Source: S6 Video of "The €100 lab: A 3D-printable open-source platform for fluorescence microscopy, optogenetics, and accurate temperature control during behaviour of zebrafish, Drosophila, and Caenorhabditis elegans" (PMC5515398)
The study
The authors built FlyPi, a low-cost, modular device with a 3D-printed frame, a Raspberry Pi computer and camera, and Arduino-based light and temperature control. They try it for microscopy, fluorescence, behavioural filming, optogenetics and thermogenetics in small model animals.

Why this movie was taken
It is the C. elegans example for behavioural filming. Unrestrained worms are on an agar plate. In Fig 4B the light is red, from the device's LED ring; dim red light is largely invisible to this species. It is a single greyscale view with no fluorescent marker; strain, age and any treatment are not stated. A clock labelled 'sec' runs from 00:00 to 12:24; whether this means seconds and hundredths or minutes and seconds is unclear, and it may not show real time. The file has 745 frames. No scale is given.

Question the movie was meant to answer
Can individual worms and their posture and movement be followed with this camera and lighting, and what does each worm do over the recording?

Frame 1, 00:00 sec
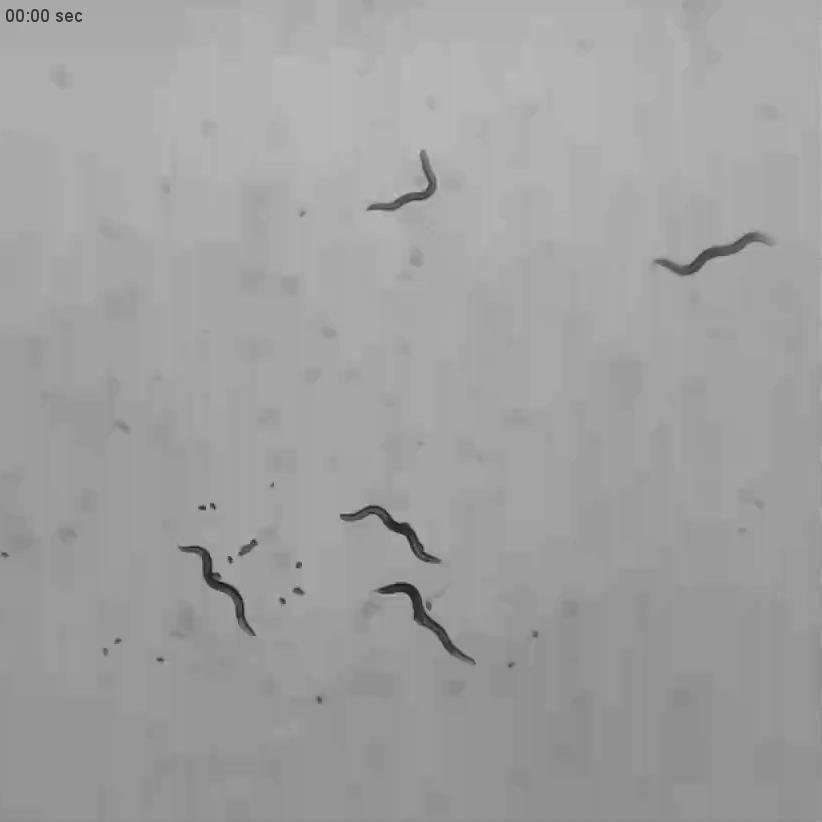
Five *C. elegans* lie on the agar, each holding the dorsoventral bends used for crawling. In this species, body-wall muscles contract on one side while GABA motor neurons relax the opposite side. Cholinergic motor neurons and stretch feedback pass each bend along the body. Worms lie on their left or right side, so these bends appear in the plane of the plate, and the thin water film that presses them to the agar lets the bends push them along. Forward waves run from head to tail, and command interneurons can switch the body into reversal.

Four worms carry a shallow S-shaped wave of about one to one and a half cycles, the normal crawling posture. The fifth, the upper one near the middle, is bent sharply near one end, which could be a turn or just a deep bend. The far-right worm's tips look soft, the right one most, which could be motion or defocus. One frame cannot give direction, and head and tail are not yet certain.

Small dark ovals cluster around the three lower worms. They are probably laid eggs, which would make some of these worms adult hermaphrodites. One oval touches the leftmost worm's mid-body, near where a vulva would be, but it may simply lie there. The recording tests whether each worm's waves, reversals and turns can be followed unrestrained under dim red light.

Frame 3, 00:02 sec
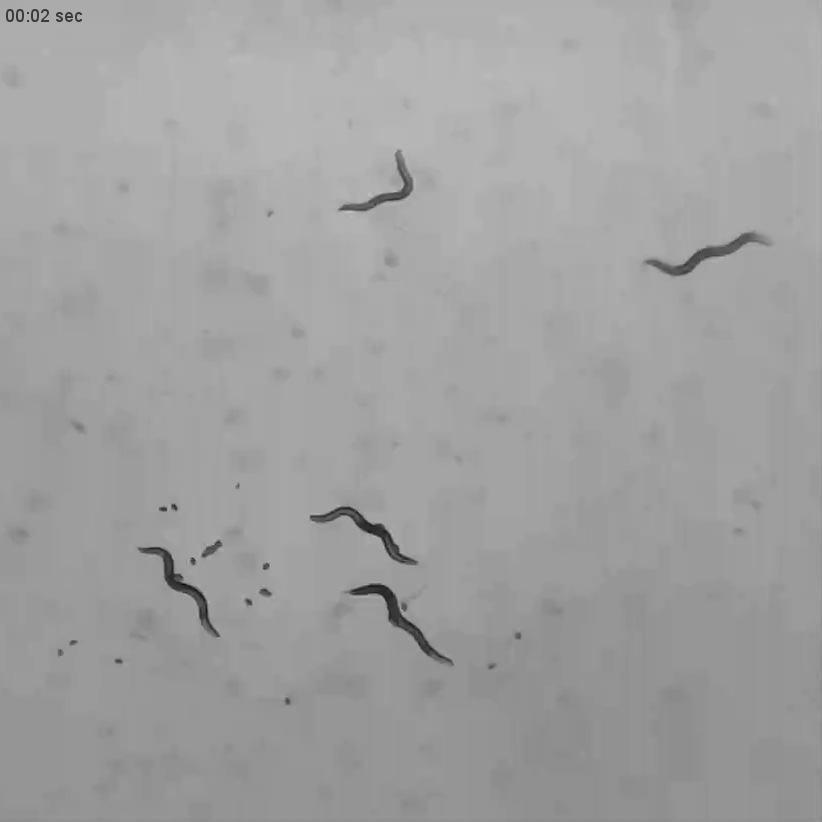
None of the five worms crawls measurably over this interval, and no bend travels along a body, so each one's muscle-contraction pattern is essentially unchanged. The worms do shift leftward, but neighbouring eggs and marks on the agar shift by matching amounts, greatest at the left and least at the right, so the image was probably stretched or rescaled. The upper worm keeps its sharp bend, so a turn is neither supported nor excluded. The far-right worm's tips are still soft although it has not moved relative to the agar, which favours defocus over motion.

On agar, crawling *C. elegans* typically takes about two seconds per undulation (about 0.47 Hz forward in one wild-type study, PMC7986531). A true two-second gap should therefore reveal movement in any active crawler. Five simultaneous pauses are possible, but more probably the real interval is only a small fraction of a cycle. The oval stays at the leftmost worm's mid-body, which cannot distinguish an attached egg from one lying beside it.

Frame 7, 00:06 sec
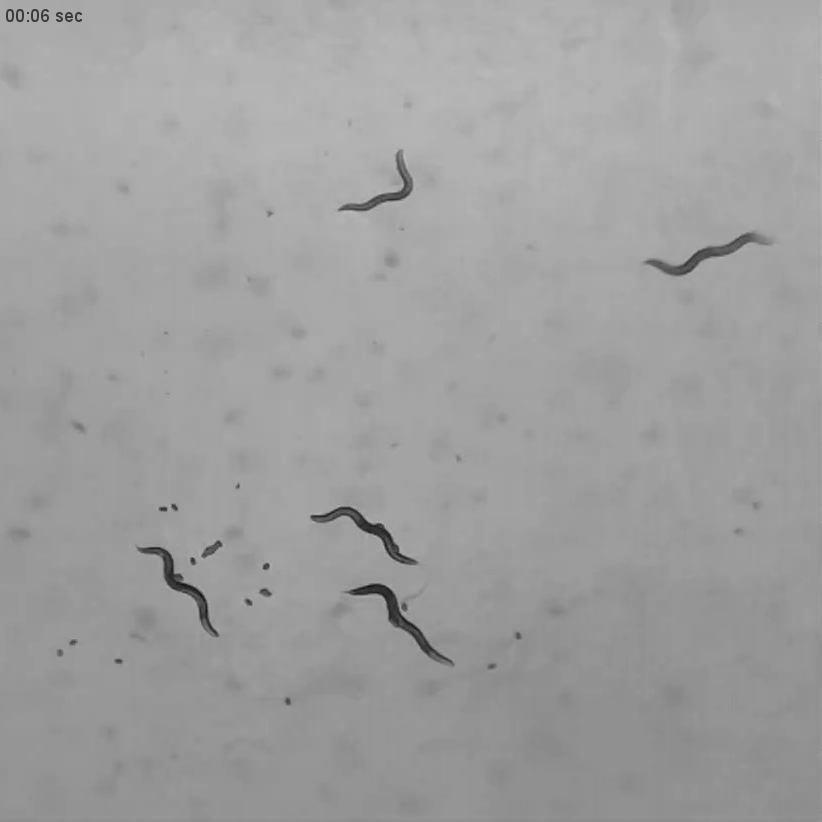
All five worms hold nearly the same bends, so their body-wall muscles have not yet carried a wave along any body by a readable amount. The eggs now stay in place, so the earlier image stretch cannot hide movement. The upper worm's sharp bend looks slightly rounder, and its short arm may have swung a little, perhaps a small change in muscle tone. The leftmost worm's tips may also have shifted slightly, but these differences are close to the blur limit and do not establish crawling.

The clearer image gives a tentative clue to polarity. A hermaphrodite's tail tapers to a fine point while its head is blunter, and the leftmost and lowest worms end in a fine point at their upper-left ends, so these are probably tails. The far-right worm's tips remain soft while its bends stay fixed, so defocus or lens blur now explains them better than motion.

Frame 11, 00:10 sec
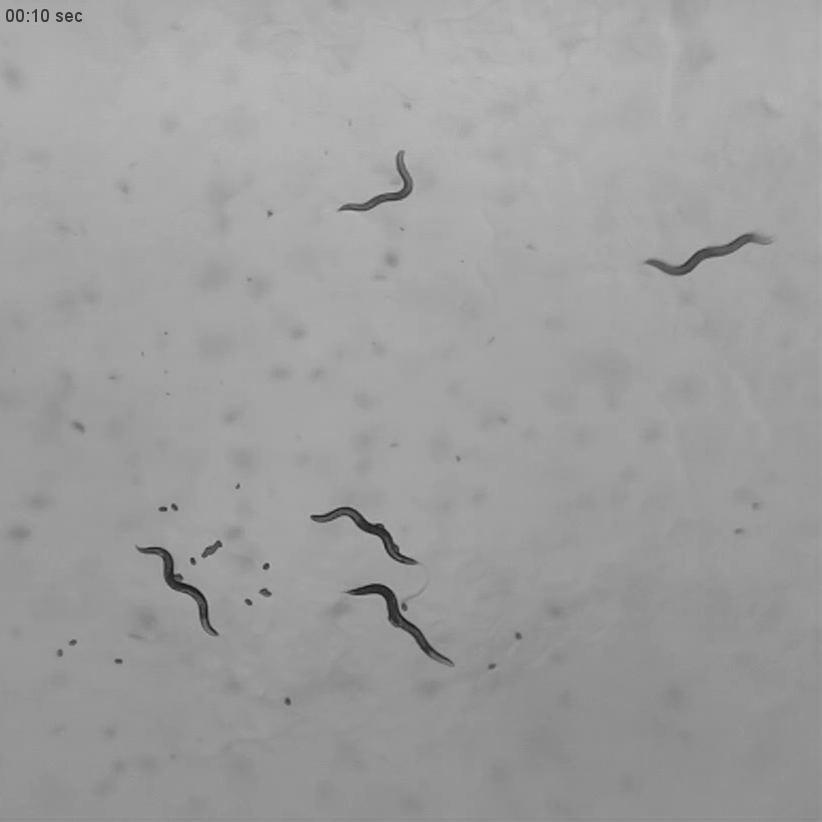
All five worms still hold their bends, so no contraction wave has advanced far enough along a body to read as crawling. The leftmost worm's fine tip and the upper worm's short arm look displaced by only about a blur width, which is too little to show a tail flick or a turn.

The agar probably records earlier crawling, however. As fine detail sharpens, faint curved lines emerge below and beside the lower worms. They resemble the shallow grooves worms press into agar, although scratches are possible. A thin pale arc between the two central worms could be another track, a fibre or a young larva, and it shows no clear movement of its own. The middle worm also has small bumps along one side of its mid-body, which may be a vulval protrusion or clinging eggs. Either would fit a gravid adult, but the frames do not resolve which it is.

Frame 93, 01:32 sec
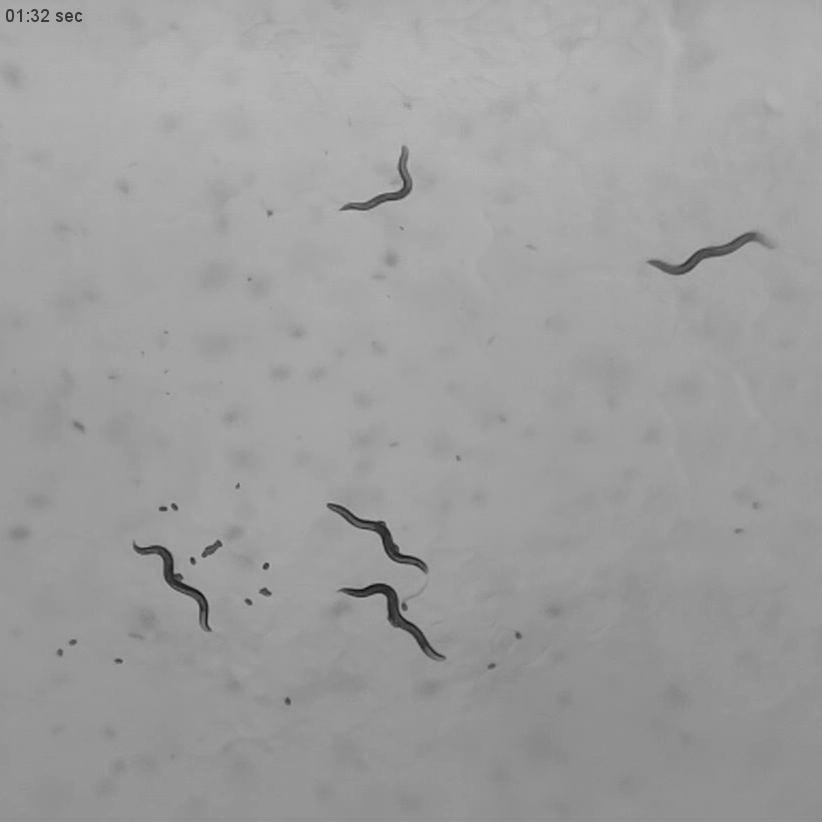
The three lower worms are all backing up by measurable amounts relative to the fixed eggs, while the upper two edge slightly the other way or stay put. The middle worm goes farthest, sliding lower-right end first by a little over a tenth of a body length. One bend stays nearly fixed on the agar while the trailing upper-left end slips past it, hooks and straightens. Body-wall contraction is therefore passing toward that end and pushing the worm the other way. Its blunter trailing end is probably the head, which would make this a reversal.

The lowest and leftmost worms each slide about 7% of a body length toward their fine tips, which I take as tails, so these are probably slow reversals too; a mistaken tail assignment is less likely in both at once. Nothing visible shows a shared trigger. The leftmost worm also swings its lower-right tip. The upper worm opens its sharp bend slightly, and the far-right worm creeps about 3% toward its right tip, which curls, so not all its smear is defocus.

The middle worm's bumps scarcely travel with it, favouring eggs beside it. The clock rolls over at 60, excluding hundredths; sixtieths would fit ordinary crawling, whereas true minutes and seconds would mean near-quiescent worms.

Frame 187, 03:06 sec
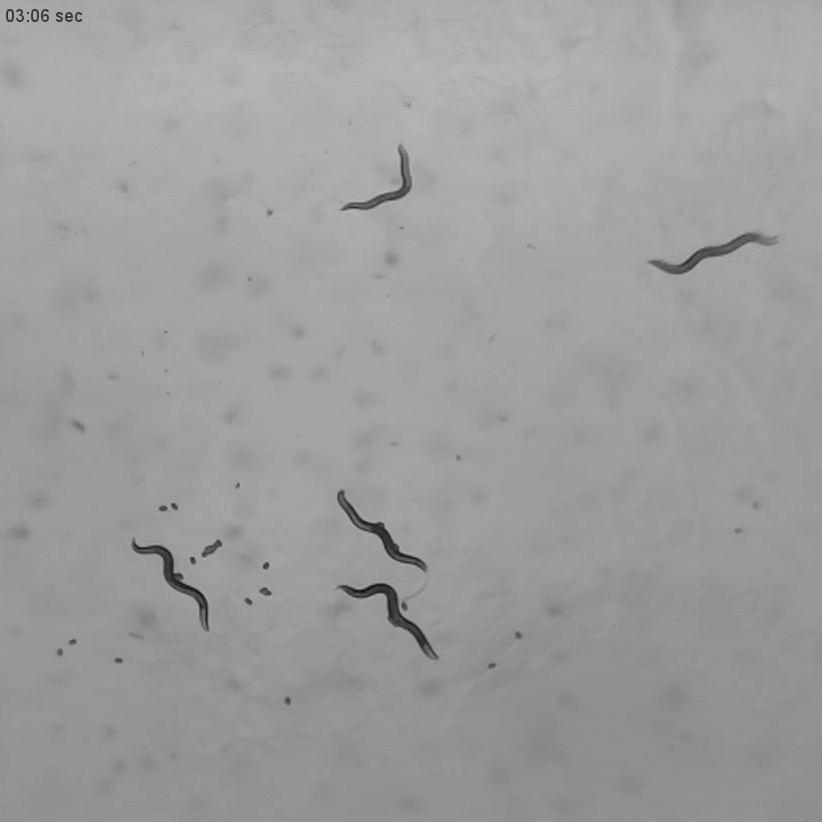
The worms have mostly stopped travelling and are moving one end while the rest of the body stays parked, a pattern that fits head searching during a pause. The middle worm shows it best: its blunt upper-left end swings upward, flicks back to the left, then lifts again, while its mid-body and opposite tip hold position beside the eggs. The lowest worm hooks and then straightens its lower-right end. The leftmost worm's lower-right tip, the upper worm's short arm and the far-right worm's right tip also swing, by smaller amounts. Residual creep is only about 1 to 3% of a body length in each worm.

In *C. elegans*, head and neck muscles are driven by their own motor neurons, including RMD and SMD, so the head can bend without launching a propulsive body wave. SMDD cells are required for head bending and sense neck stretch (PMC6010301). These mobile ends are therefore probably heads. That supports the earlier fine-tip tail assignments and makes the earlier backward creeping of the three lower worms probably brief reversals. The pause could be feeding-related dwelling, but no bacterial lawn is discernible.

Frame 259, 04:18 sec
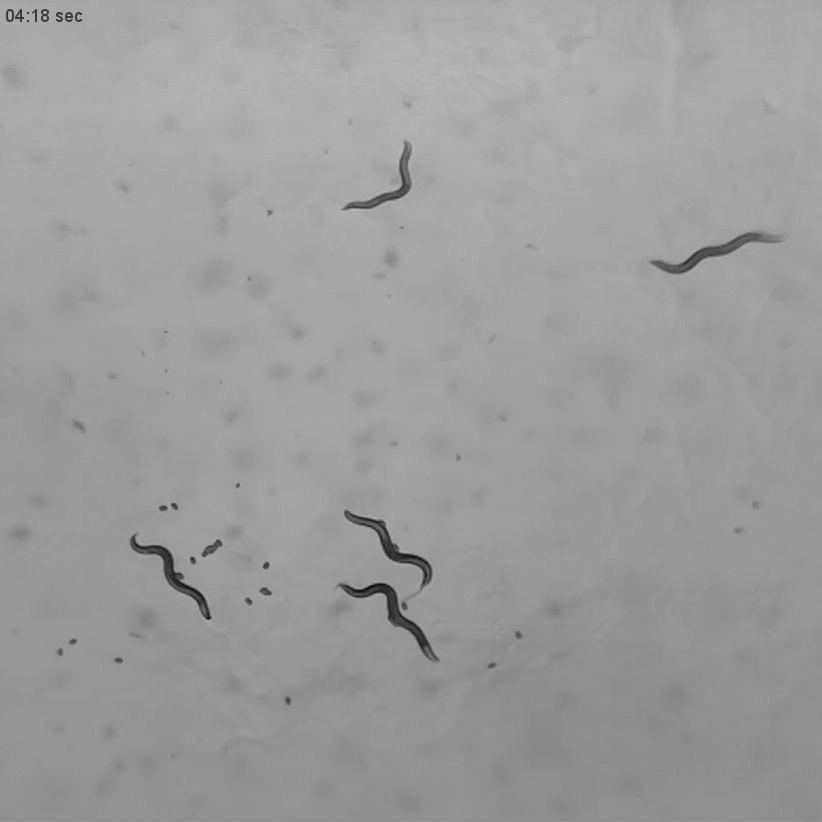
The middle worm has gone from head searching into a second, larger reversal. Its blunt upper-left end first holds raised, then draws back steadily while the opposite end leads, carrying the body about 15% of its length. Its bends stay nearly fixed on the agar as the body slides through them, so contraction waves are probably travelling tail to head. In other work, command interneurons such as AVA and A-type motor neurons drive this state, the A-type cells acting as local oscillators (PMC5780044); nothing here shows what triggered it.

The leading end bends along the pale arc, covering its near part while the far end stays beside the same egg. The arc is therefore probably this worm's earlier groove, retraced in reverse, which supports the fine-tip tail assignment. The side bumps stay put, further favouring eggs.

The leftmost worm's presumed head pulls in slightly as its tail tip curls, a backward creep of roughly 5% of its length. The upper and far-right worms edge toward their mobile ends by about 2 to 3%, and the lowest stays parked, so these animals act independently.

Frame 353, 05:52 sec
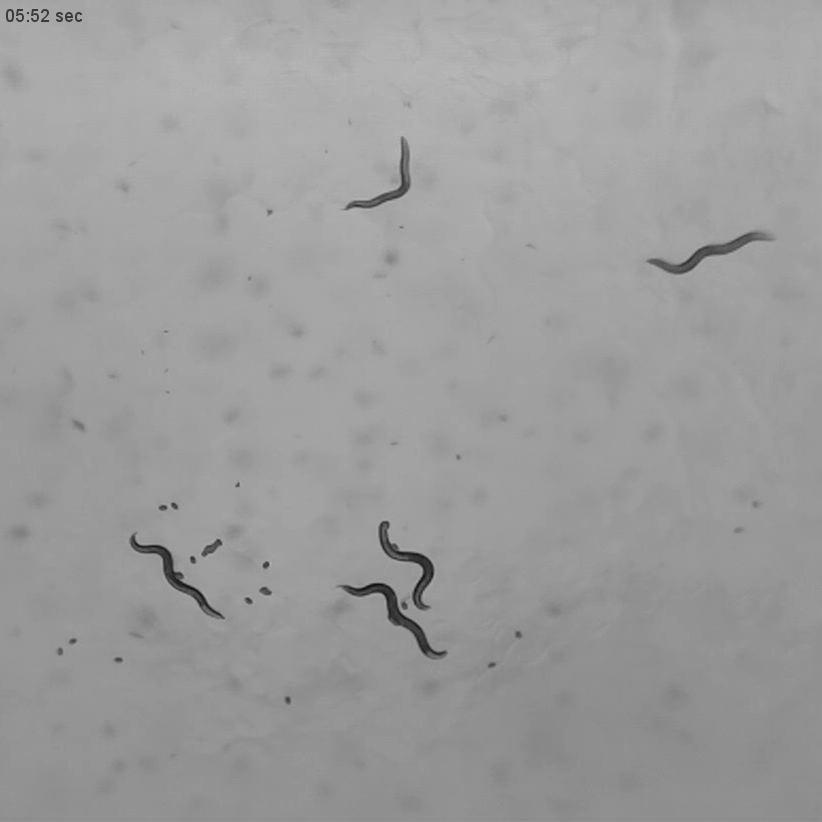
The middle worm sustains its reversal, drawing its presumed head back by a little over a quarter of a body length as the tail end leads. The rear half bends downward and its fine tip hooks away from the old path, so posterior muscles are probably still starting new bends that pass headward. Its head has now slid back to the outermost side bump, which stayed in place, confirming that this bump is not part of the body; it is most likely an egg. The tail at first follows the pale arc and then departs from it, weakening the idea that the worm is simply retracing a groove.

The far-right worm also changes direction. It edges on toward its soft right end until about 05:16, then backs the other way by about 6% of its length, bends fixed. Its left end tapers to a point and its right end is pale, as a worm's pharyngeal region is, so this is probably the onset of a reversal.

The lowest worm does the opposite, swinging and extending its lower-right end while its tail is drawn in by about 4% of its length: slow forward crawling. The leftmost worm swings its lower-right end with its tail parked, consistent with head searching, and the upper worm shifts little.

A steady reversal at the middle worm's rate would be ordinary if the clock counts sixtieths, but extremely slow in minutes and seconds, so it favours sixtieths.

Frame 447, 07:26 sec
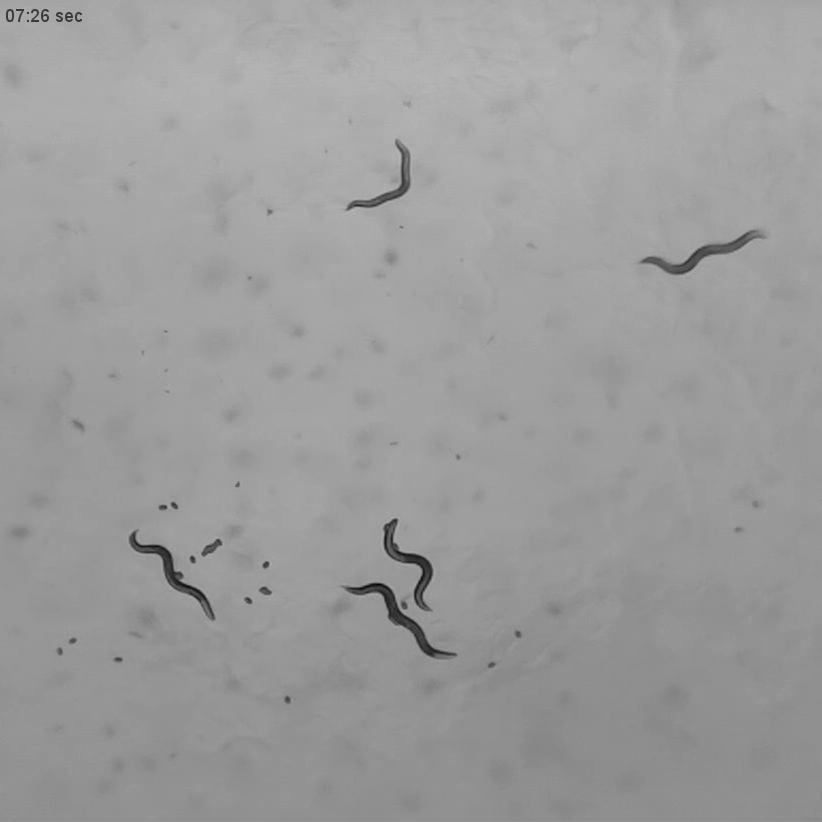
The middle worm's long reversal ends at about 06:50 and it has begun to crawl forward. Its presumed head draws back slightly farther, pauses beside the outermost egg, then extends forward past it and bends aside. The tail tip is drawn in over the same stretch, so the whole body slides forward by about 6% of its length through nearly fixed bends: this is more than a head reach. Drive has probably passed from the backward to the forward circuit while head motor neurons begin the new bend. In other work, long reversals often lead into deep omega turns (PMC4653917), but none appears here. Both eggs stay in place as the head passes, strengthening that reading.

The lowest worm keeps crawling slowly forward, its tail drawn in by about another 4% of its length as its head end opens from a hook and extends. The leftmost worm's head end swings and begins to pull in late in the interval, and the upper worm flexes and straightens its short arm with little body travel.

The far-right worm continues to slide by about a twentieth of its length through a nearly fixed bend, away from its soft right end. Since the left end is the finer one, this is probably the same slow reversal continuing.

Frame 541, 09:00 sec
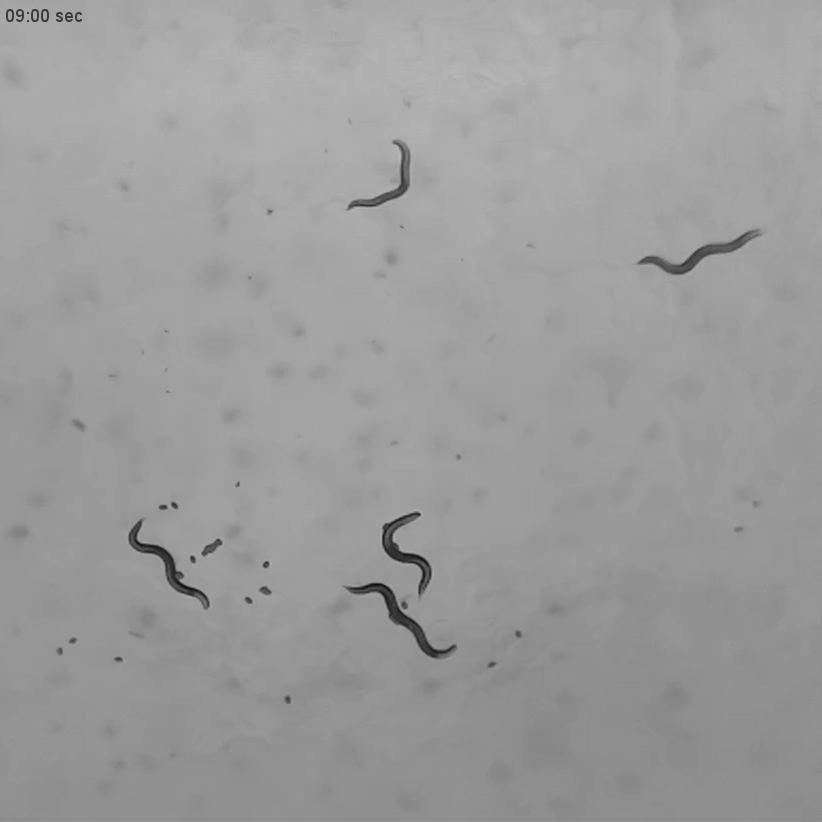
The middle worm is now crawling forward steadily. Its head extends past the outermost egg and sweeps rightward into a deep curve, while the tail is drawn up behind it, and the whole body advances by about a fifth of its length. Body and tail follow the head through nearly fixed bends, so waves are probably travelling head to tail again, the state that B-type motor neurons and command cells such as AVB drive in other work. The head now points away from its original direction, though without a closed omega turn.

The leftmost worm does the opposite: its presumed head withdraws and curls as the finer end extends, a slow reversal of about a tenth of its length. The egg at its mid-body stays put as the body slides past, so it is probably lying on the agar, not emerging from the vulva.

The lowest worm has stopped advancing; it repeatedly hooks and straightens its head with its tail parked. The upper worm flexes its arm tip and edges forward by about 1 to 2%. The far-right worm creeps on in the same direction by about 3%, tapered end leading, so probably still backward.

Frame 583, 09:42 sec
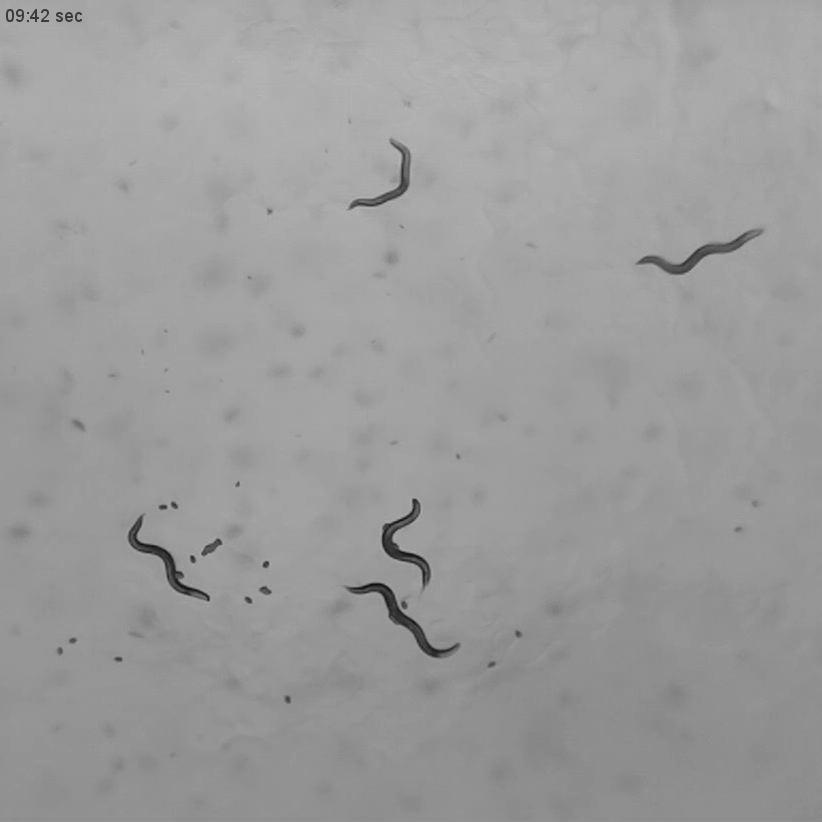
The middle worm's head muscles have now bent to the opposite side, so its forward run begins a new half-cycle. Its head extends slightly along its rightward path, then swings upward, adding a counter-bend in front of the deep curve. The body advances by about 8% of its length with the tail drawn in behind, and the mid-body stays threaded past the same eggs. Alternating dorsal and ventral head bends normally set up the wave that passes tailward, but this bend has not yet travelled far, so it could also be exploratory. The rightward sweep was probably part of this swing, leaving the final heading unsettled.

The leftmost worm's slow reversal has nearly stopped; its presumed head uncurls and straightens beside the parked body. The upper worm's arm-tip hook opens into a broader bend slightly farther from the tip, with barely any travel. The lowest worm briefly straightens and re-hooks its head, and the far-right worm's creep has essentially paused.

